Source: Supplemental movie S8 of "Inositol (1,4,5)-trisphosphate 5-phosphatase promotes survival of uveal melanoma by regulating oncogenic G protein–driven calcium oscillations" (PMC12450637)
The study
Most uveal melanomas carry constitutively active mutants of the G protein subunits GNAQ or GNA11, which activate phospholipase C-beta and so produce IP3, a messenger that releases calcium from internal stores. The authors study how such cells handle this signal, using cell lines and tumour cells from a patient biopsy.

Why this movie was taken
It shows cells from a fine-needle biopsy of a primary human uveal melanoma, in short-term culture on fibronectin-coated glass, after 24 h with the GNAQ/11 inhibitor FR900359. A companion movie shows cells from a primary tumour without the inhibitor. Cells are loaded with the dye Oregon Green 488-BAPTA-1, AM (shown in grey, brighter when cytoplasmic calcium rises). Single panel, widefield fluorescence, 10X objective, room temperature. The methods give one image every 10 s; the file repeats some frames. No clock or scale bar is visible in the frames supplied.

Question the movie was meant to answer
How does cytoplasmic calcium behave over time in individual tumour cells when GNAQ/11 signalling is inhibited?

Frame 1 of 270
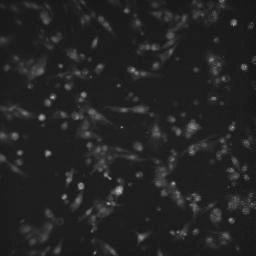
These cells come from a primary uveal melanoma and have spent 24 h with FR900359, which traps Gαq and Gα11 in their GDP-bound, inactive form. Without the drug, mutant GNAQ or GNA11 would keep phospholipase C-beta cutting PIP2 into diacylglycerol and IP3. IP3 opens its receptors on the endoplasmic reticulum and lets calcium into the cytoplasm, while SERCA and plasma-membrane pumps clear it; in many cell types the feedback between release and clearance yields spikes or oscillations. The movie asks what cytoplasmic calcium does once that drive is cut, and whether any cells still fire through other routes.

The culture is mixed. Spindle-shaped cells have spread on the fibronectin and send out long tapered processes, whereas others are small and round, single or clustered, and are probably poorly attached, dying or non-tumour cells from the biopsy. Most cells hold a dim to moderate Oregon Green BAPTA-1 signal, so they have taken up and de-esterified the dye. A few compact cells are much brighter, but this dye reports at one wavelength, so thickness, dye loading or high calcium could each explain that. One frame gives only a baseline; only changes within the same cell will reveal calcium signalling.

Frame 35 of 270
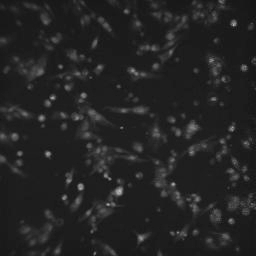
Cytoplasmic calcium stays flat across the culture: no spindle-shaped or round cell brightens and recovers beyond flicker, and no wave passes between neighbours. Every third frame in the file is a repeat, so this covers only about four minutes of real time. The spread cells seem to keep calcium release and leak in balance with pumping by SERCA and the plasma membrane, as expected if FR900359 has lowered phospholipase C-beta activity and IP3. Quiet cells alone do not prove this, however. They might be silent without the drug too, so the companion culture matters, and very brief or weak transients could escape notice here.

The compact bright cells also hold their signal, so they were not simply caught at the peak of a short spike. Thick cell bodies, heavy dye loading or lastingly high calcium, perhaps in damaged cells, remain possible. The spindle cells keep their processes and dye, which suggests that their membranes are intact.

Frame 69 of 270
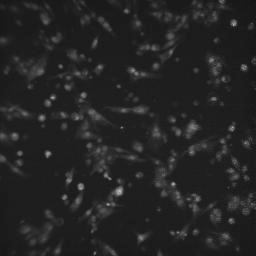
Cytoplasmic calcium remains at a steady resting level: no spindle-shaped cell, round cell or cluster shows a rise and recovery larger than flicker. Allowing for the repeated frames, the quiet period now reaches about seven and a half minutes. Slow, minute-scale oscillations are therefore less likely in these cells, although a brief transient or a rarely firing cell could still be missed. The untreated companion culture also fires little over its first few minutes, so this early quiet is weak evidence for the inhibitor.

The spread cells also show no sustained climb, so calcium leak and entry are probably still matched by SERCA and plasma-membrane pumping. This fits low IP3 under FR900359, but the movie measures neither IP3 nor store content. Full stores with closed IP3 receptors and stores too depleted to release calcium could look equally flat; a test stimulus, absent here, would help separate them. The compact bright cells hold their signal too, which leaves their cause unresolved.

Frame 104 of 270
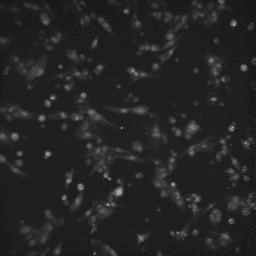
One spread cell near a group of small round cells probably fires a single, very brief calcium transient early in this interval: its body and short processes brighten together by about half above rest, in one image only, so the whole event lasts less than about 20 s. Its outline holds and its neighbours stay dark, which favours a cell-wide calcium rise over movement or a lamp change. All other cells stay at rest, now for about eleven and a half minutes. In the untreated companion, firing has become frequent by this stage, so the quiet here is more telling than before. Room temperature slows channels, pumps and enzymes, which in other cells can stretch the interval between calcium spikes.

FR900359 also blocks wild-type Gαq and Gα11, so any input from receptors that use them, such as P2Y receptors sensing ATP leaked by damaged neighbours, should be silenced along with the mutant protein. Receptor tyrosine kinases acting through phospholipase C-gamma could still make IP3, and calcium entry is another route open to the cell that fired; the movie separates neither. The mostly flat signal fits loss of Gq/11 drive without telling mutant from normal protein. The brightest compact cell in the central cluster also holds steady, so it is not slowly oscillating on this timescale.

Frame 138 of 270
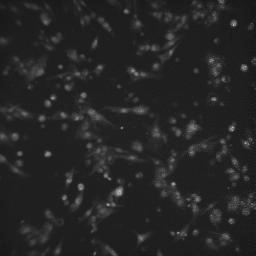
One isolated, compact cell left of the central network probably fires a calcium transient early in this interval. Its signal rises by roughly two-thirds within one 10 s image, holds for about 20 s and is back at rest within about 40 s. The bright area stays nearly the same size and place at the peak, and the cell's side lobe becomes less distinct only afterwards, so rolling or blebbing explains the brightening less well than calcium release or entry. Such an abrupt onset suits channels opening together, either IP3 receptors or plasma-membrane channels, and the quick recovery shows that pumps can clear the load. The cell's identity is unknown. Its neighbours do not respond, so nothing suggests a spreading signal such as ATP release.

Later, one small cell in the curved strand of cells beside the large empty space brightens weakly for about 20 s, perhaps a second, smaller transient. Nearly all other cells stay at rest at about 15 minutes of real time. The spindle-shaped cells neither flare nor drift upward, and their processes remain extended, so calcium handling still looks balanced with Gq/11 inhibited.

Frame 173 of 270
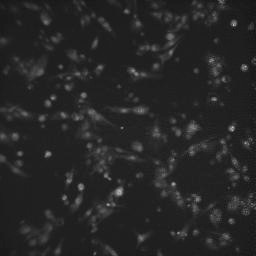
Cytoplasmic calcium stays at rest in nearly all cells, now for about 19 minutes, and no cell fires a sharp transient. The isolated compact cell does not fire again, so it shows no sign of rapid, regular oscillation. One rounder cell beside the upper network of processes slowly brightens by about a sixth over the last few minutes. A creeping calcium rise or a change in cell thickness could each do this, and its speed is unlike that of a spike.

The cells have lost only about a tenth of their signal above the surroundings since the start, so dye loss or bleaching could hide a small calcium climb but not a large one. Oregon Green BAPTA-1 binds calcium tightly (Kd about 170 nM in vitro), so it should report moderate rises above rest. Its limit is at the other end: if the brightest cell of the central cluster already holds high calcium, the dye there could be near saturation and mask further rises. The isolated compact cell brightened strongly earlier, so its dye had room to respond. The steadiness of the dimmer spindle cells remains the better evidence of quiet, and still fits low IP3 under FR900359.

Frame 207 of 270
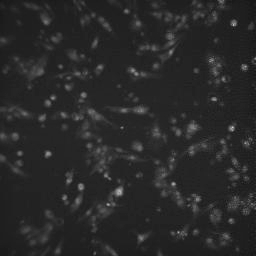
Most cells hold cytoplasmic calcium at rest, now for about 23 minutes, and no convincing sharp transient appears in any spindle-shaped or compact bright cell. The rounder cell beside the upper network, which had been slowly brightening, returns to its earlier level within about two minutes. This could be the end of a slow, weak calcium rise, but a small change in shape would look the same. A slight brightening late in the interval also affects the empty spaces between cells, so it should not be read as a shared calcium rise.

The quiet need not come only from an immediate fall in IP3. Twenty-four hours of FR900359 is long enough for cells to change gene expression; in other work, this inhibitor pushed uveal melanoma cells of low metastatic class, but not those of high class, back toward a melanocyte-like state (PMC7948511), and the class of this tumour is not given. Altered levels of IP3 receptors, pumps or entry channels could therefore contribute; a recording soon after adding the drug would help separate this from acute loss of phospholipase C-beta drive. The spread cells keep their shape and processes, so the calm still looks like maintained calcium balance rather than collapse.

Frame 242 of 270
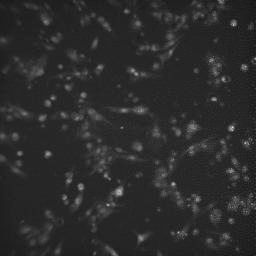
Cytoplasmic calcium now rises and falls in at least ten separate cells within about two and a half minutes, the first real burst of activity in this culture. A spindle cell left of centre brightens through its body and tapered process within about 30 s and is back at rest about 40 s after its peak. The rounder cell beside the upper network climbs slowly, surges and falls within another minute. An isolated small spindle cell, a round cell at the edge of the central network and several cells along the top and left margins fire too, most for 20–60 s each. A small cell near the right edge is at its peak in the current frame. Most of these peaks fall within little more than a minute, yet most cells beside them stay dark and outlines hold, which argues against a lamp or focus change.

The cells are mostly far apart and show no clear wave, so direct cell-to-cell spread is unlikely. A weak shared trigger could explain the clustering, for example light stress or a substance released into the medium. With Gq/11 blocked, calcium entry, including through ATP-gated channels, or IP3 from phospholipase C-gamma could carry it. Gi-derived βγ subunits are a poorer candidate, because in several cell types they need active Gαq to release calcium (PMC11372221). Incomplete inhibition also remains possible. The spindle cell and the upper round cell settle about a fifth below their earlier level, perhaps through continued pumping or some dye loss. Most cells remain at rest after about 27 minutes.

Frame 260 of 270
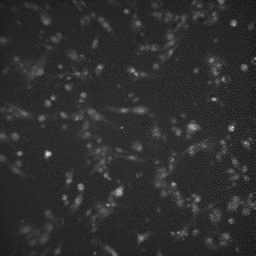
Cytoplasmic calcium rises in two cells, far apart and one after the other, so sporadic signalling continues under FR900359. A broad cell right of centre is steady at first, brightens by about two-fifths within roughly 10 s, and is already dimmer in the current frame. The isolated compact cell left of the central network then brightens abruptly within one image, with its outline little changed. It is the same cell that fired early in the recording, about 17 minutes before, and the new rise has the same fast onset and nearly the same height. This repeat supports a true calcium event over rolling, and shows that its dye was not saturated. Its recovery is not yet visible.

The small cell near the right edge, which was at its peak when this interval began, returns to rest within about a minute, as expected when pumps clear the calcium. Fast onset suits channel opening, by IP3 receptors or plasma-membrane entry, better than a slow leak. The cells around the three stay steady, so none of them passes its rise to neighbours. Most of the culture remains at rest after about 29 minutes, so activity is sparse rather than absent.

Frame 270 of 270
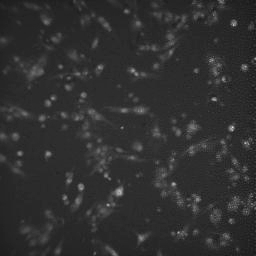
Cytoplasmic calcium returns to rest in both cells that had just fired, so clearance still works in them under FR900359. The isolated compact cell stays bright for about 20 s, drops back to its resting level within roughly the next 10 s, and then stays slightly below it. The broad cell right of centre loses most of its rise in about 10 s and drifts lower for the next minute. A full return with little change of outline supports a calcium transient over rolling or membrane rupture. Release or entry probably stopped while SERCA and plasma-membrane pumps removed the calcium; room temperature and calcium binding by the dye may have slowed the fall.

The compact cell has now fired twice, about 17 minutes apart, too few events to call an oscillation. Most other cells end at rest after 30 minutes, with somewhat less signal above their surroundings than at the start, probably from bleaching or dye loss. Only about one cell in eight has shown a clear transient, against nearly two-thirds in the untreated companion culture, where many cells fire repeatedly. The contrast supports the idea that active Gq/11 drives most of the spiking, although the two cultures may differ in more than the drug.

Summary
Mutant Gαq or Gα11 normally keeps phospholipase C-beta making IP3, which releases calcium from the endoplasmic reticulum; SERCA and plasma-membrane pumps clear it. After 24 h with FR900359, most of these biopsy cells held steady cytoplasmic calcium for the whole recording, which lasts about 30 minutes because every third frame is a repeat. Spread cells largely kept their shape, so they appeared to stay in calcium balance. For the first 23 minutes only a few isolated transients appeared: a spread cell fired for less than 20 s at about 8 minutes, a compact cell for about 40 s at about 12 minutes, and a small cell weakly at about 14 minutes. Between about 24 and 27 minutes, around a dozen cells scattered through the culture each fired once, most for 20–60 s. A broad cell fired at about 28.5 minutes and the compact cell again just after, and both returned to rest by the end. Most cells beside the firing ones stayed dark and no wave crossed the culture. Release or entry therefore remained possible, and clearance worked in the cells that fired.

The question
With Gq/11 inhibited, calcium in most individual cells stays near rest, with rare, brief rises and no sustained oscillation or wave; a late, loosely clustered burst is the main exception. Frames 1, 69, 173 and 270 show the resting state; the burst lies between frames 216 and 243. By the same measure, about one cell in eight fired here (19 of 160) and almost all fired once, whereas nearly two-thirds (118 of 183) fired in the untreated companion, most of them repeatedly and for longer, about 70 s rather than 30 s at half height. The movie pair therefore supports the view that active Gq/11 drives most of the spiking. Its limits are one culture per condition, no statement that both came from one tumour, uncertain cell identity, no absolute calcium level, and weak or short events that could be missed. Recording the same cells before and after the drug would settle the cause.

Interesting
First, the compact cell fired twice, 17 minutes apart, with nearly the same abrupt rise. It may retain a Gq-independent route, such as phospholipase C-gamma or calcium entry, or it may not be a tumour cell. Confidence is high that both are calcium events and low for the mechanism. Calcium-free medium, IP3-receptor block and genotyping of that cell would help.

Second, more than half of the transients fell within about three minutes, far more clustered than independent, evenly spread firing would give. A shared trigger is likely, perhaps light stress or ATP acting on ATP-gated channels. Weakening inhibition is less likely, because FR900359 leaves Gq slowly (a close derivative has a half-time of about 93 minutes at 37 °C, PMC7070167). The untreated culture is also quiet for its first few minutes, so time under the lamp may matter in both. Confidence is moderate for clustering and low for its cause. Varying the light dose and adding apyrase would test this.

Third, signal between cells rose throughout and faster from about 22 minutes, just before the burst, while cells lost about 15% of their signal above the surroundings. A brighter lamp should have raised the cells too. Dye may be leaving cells through anion transporters or lysis and shining in millimolar calcium; the untreated culture shows a smaller rise. Confidence is low to moderate for leakage. Probenecid, fresh-medium exchange, a cell-free field and a death marker would test it.

